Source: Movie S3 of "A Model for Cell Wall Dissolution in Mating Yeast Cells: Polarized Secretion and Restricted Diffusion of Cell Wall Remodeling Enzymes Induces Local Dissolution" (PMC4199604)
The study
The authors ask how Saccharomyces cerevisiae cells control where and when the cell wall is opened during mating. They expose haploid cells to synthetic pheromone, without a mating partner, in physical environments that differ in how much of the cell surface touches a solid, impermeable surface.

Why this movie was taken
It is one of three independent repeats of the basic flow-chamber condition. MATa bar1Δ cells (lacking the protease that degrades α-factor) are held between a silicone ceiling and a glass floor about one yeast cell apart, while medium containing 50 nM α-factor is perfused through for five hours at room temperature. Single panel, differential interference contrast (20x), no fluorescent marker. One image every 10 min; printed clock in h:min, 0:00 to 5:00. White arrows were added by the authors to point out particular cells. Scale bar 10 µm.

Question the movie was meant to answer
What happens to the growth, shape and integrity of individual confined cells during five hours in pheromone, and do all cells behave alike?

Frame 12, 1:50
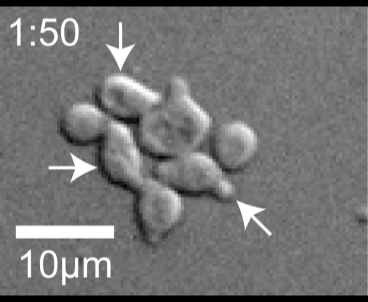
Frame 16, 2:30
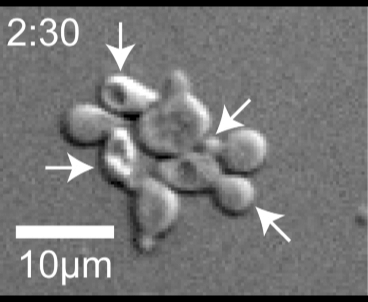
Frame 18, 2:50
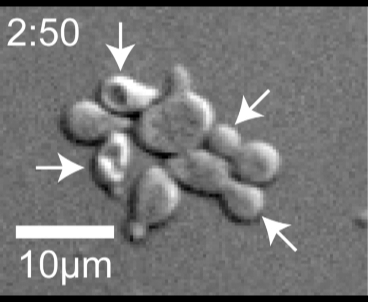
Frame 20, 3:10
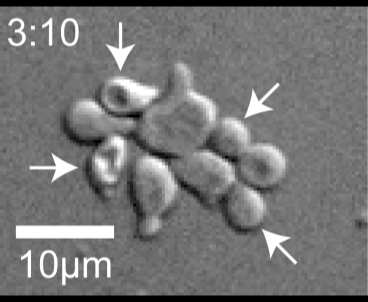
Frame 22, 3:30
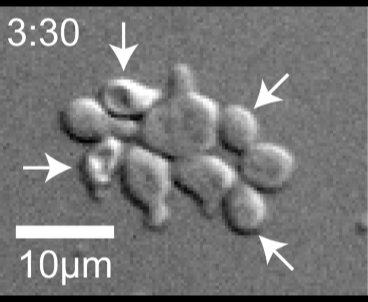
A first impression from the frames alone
Two newborn cells collapse at the same age, about 110 min after bud appearance, while their mothers polarise and survive. Seen: the second daughter appears as a knob at 1:50 and is pitted at 3:40. The first daughter's offspring appears at 2:20 and is pitted at 4:10. Both intervals are 110 min at 10 min sampling, though the clock times differ by 30 min. Each mother forms a neckless point shortly before her daughter fails: the right-hand mother at 3:20, the first daughter at 3:40. Across the movie, no mother-daughter pair loses both members. The left cell dies and its daughter survives; the upper cell dies and its probable mother, the large cell, survives. Inference: collapse may be set by time since birth (first G1 in pheromone, or maturation of the birth scar) more than by total exposure. Siblings entering G1 together may split, one building a projection and the other failing. Against a general daughter rule, the first daughter and the far-left cell were also daughters and survived. The exact match rests on two cells.

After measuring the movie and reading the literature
Newborn yeast collapse about 100 minutes after budding
In movies of yeast trapped in mating pheromone, all four cells whose birth and collapse were both caught on camera collapsed 90 to 120 minutes after first appearing as buds, early or late in the movie, which suggests but does not prove that the risk starts when a cell's own division ends.

Yeast held in mating pheromone between two surfaces sometimes burst. The first reader noticed that two cells born during Movie S3 collapsed at the same age, half an hour apart by the clock.

What could not be tested comes first. No marker shows when these cells divided or entered G1, and only S3 contains casualties born late. Cause and mechanism are therefore inferred.

The observation holds for both cells. The right-hand mother's second bud is a faint point at 1:40, a clear knob at 1:50, and pitted for good at 3:40; the first daughter's bud is faint at 2:20, clear at 2:30, and pitted at 4:10. Internal contrast roughly doubles within one frame and stays high. The real age is 100-120 min; exact equality would arise by chance about one time in ten.

S1 adds two casualties born on camera. Across four of four, collapse comes 90-120 min after emergence, although clock times run from 1:50 to 4:10. Of twelve arrowed deaths, ten fall between 1:20 and 2:50; the other two are the late-born cells. S1 alone cannot separate age from clock, S2 has no casualty born on camera, and S4 cannot be resolved. Allowing for scoring error, chance gives such clustering at 0.03 to 0.36, depending on the null.

Birth itself is unlikely to be the whole cause: at least five casualties were budded mothers, and four of eight timed daughters lived. The simplest reading is that risk begins after division, when the pheromone programme can act. Fus2, which this lysis needs, stays in the nucleus until cytokinesis, and cells past G1 finish division before projecting.

Several measurements go against a neat version. Two casualties that looked unbudded at 0:00 took 80-90 min to die, longer than the daughters would need after division. S2's top cell died at 2:50, already with a projection. The S3 casualties were still round, and several surviving daughters polarised only hours later, so the mothers' points just before each collapse may be coincidence.

The sibling claim is unsupported: no mother-daughter pair lost both members, but chance gives that 10% of the time, and some pairs survive together.

The source paper counts deaths by time since pheromone, without lineage or age. The opened literature predicts division gating but does not time lysis; Zhang 2006 was not read. What is new is four timings: a small new case of a known kind. Many lineages at 1-2 min with a cytokinesis marker would decide it.

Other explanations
1. Coincidence in 4 cells, with nulls chosen after seeing the data (about 0.25): chance 0.01-0.21 for a 20-min range, 0.03-0.36 for 30 min. 
2. Total exposure sets death (about 0.05): fits 10 of 12 deaths, not the 2 at 3:40 and 4:10. 
3. Newborn or birth-scar weakness (about 0.1): fits 4 of 4 and both late-born cells; against it, at least 5 casualties are budded mothers (S1 right; S2 left, right, top; S3 left) and 4 of 8 timed daughters live. It predicts daughters only, so cannot cover these deaths. 
4. Small size or local contact (about 0.1): both late casualties are small and touch neighbours. Benomyl controls argue against squeezing alone, not against contact. Untested. 
5. Sibling anticorrelation: 0 both-dead mother-daughter pairs in 3 movies, but random placement gives this at 0.32, 0.41 and 0.77, together 0.10, with several parentages inferred. Against a one-of-two rule: the S3 right mother and first daughter both survive; S1's top pair too; one S1 mother appears to lose two daughters.

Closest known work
Nearest: PMC9028331 (opened): Fus2p is induced by pheromone but kept in the nucleus until cytokinesis, then directs wall removal in G1. Same: division gates the wall-opening programme. Differs: no lysis times. 
PMC4199604 (source, opened): same cells, osmotic lysis needing Fus1/Fus2; time since pheromone only. 
PMC9394524 (opened): cells past G1 finish cytokinesis before projecting; no death timing. 
PMC6010521 (opened): cites Zhang et al. 2006 for three waves of pheromone death and a need for FUS3/FAR1, and says dependence of death on arrest is unknown; population data. Zhang 2006 was not read (the one id tried failed). 
PMC12363806 (opened): wall-integrity signalling at contact sites; no newborn timing. 
Left as new: four emergence-to-collapse times, two of them in late-born cells.

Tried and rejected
Frame artefacts. Transient pitting as death (bottom cell recovers; the two casualties do not). Offspring as a bud of the large cell. Exact 110-min timer (100-120 in S3, 90 in S1). Daughter-only rule (mothers die, 4 of 8 timed daughters live). Strict sibling anticorrelation (chance 0.10). My own earlier idea that making a projection in the window makes a cell safe: dropped, because S2's top cell died after projecting and many survivors project hours later. S4 as a lineage test (too coarse).

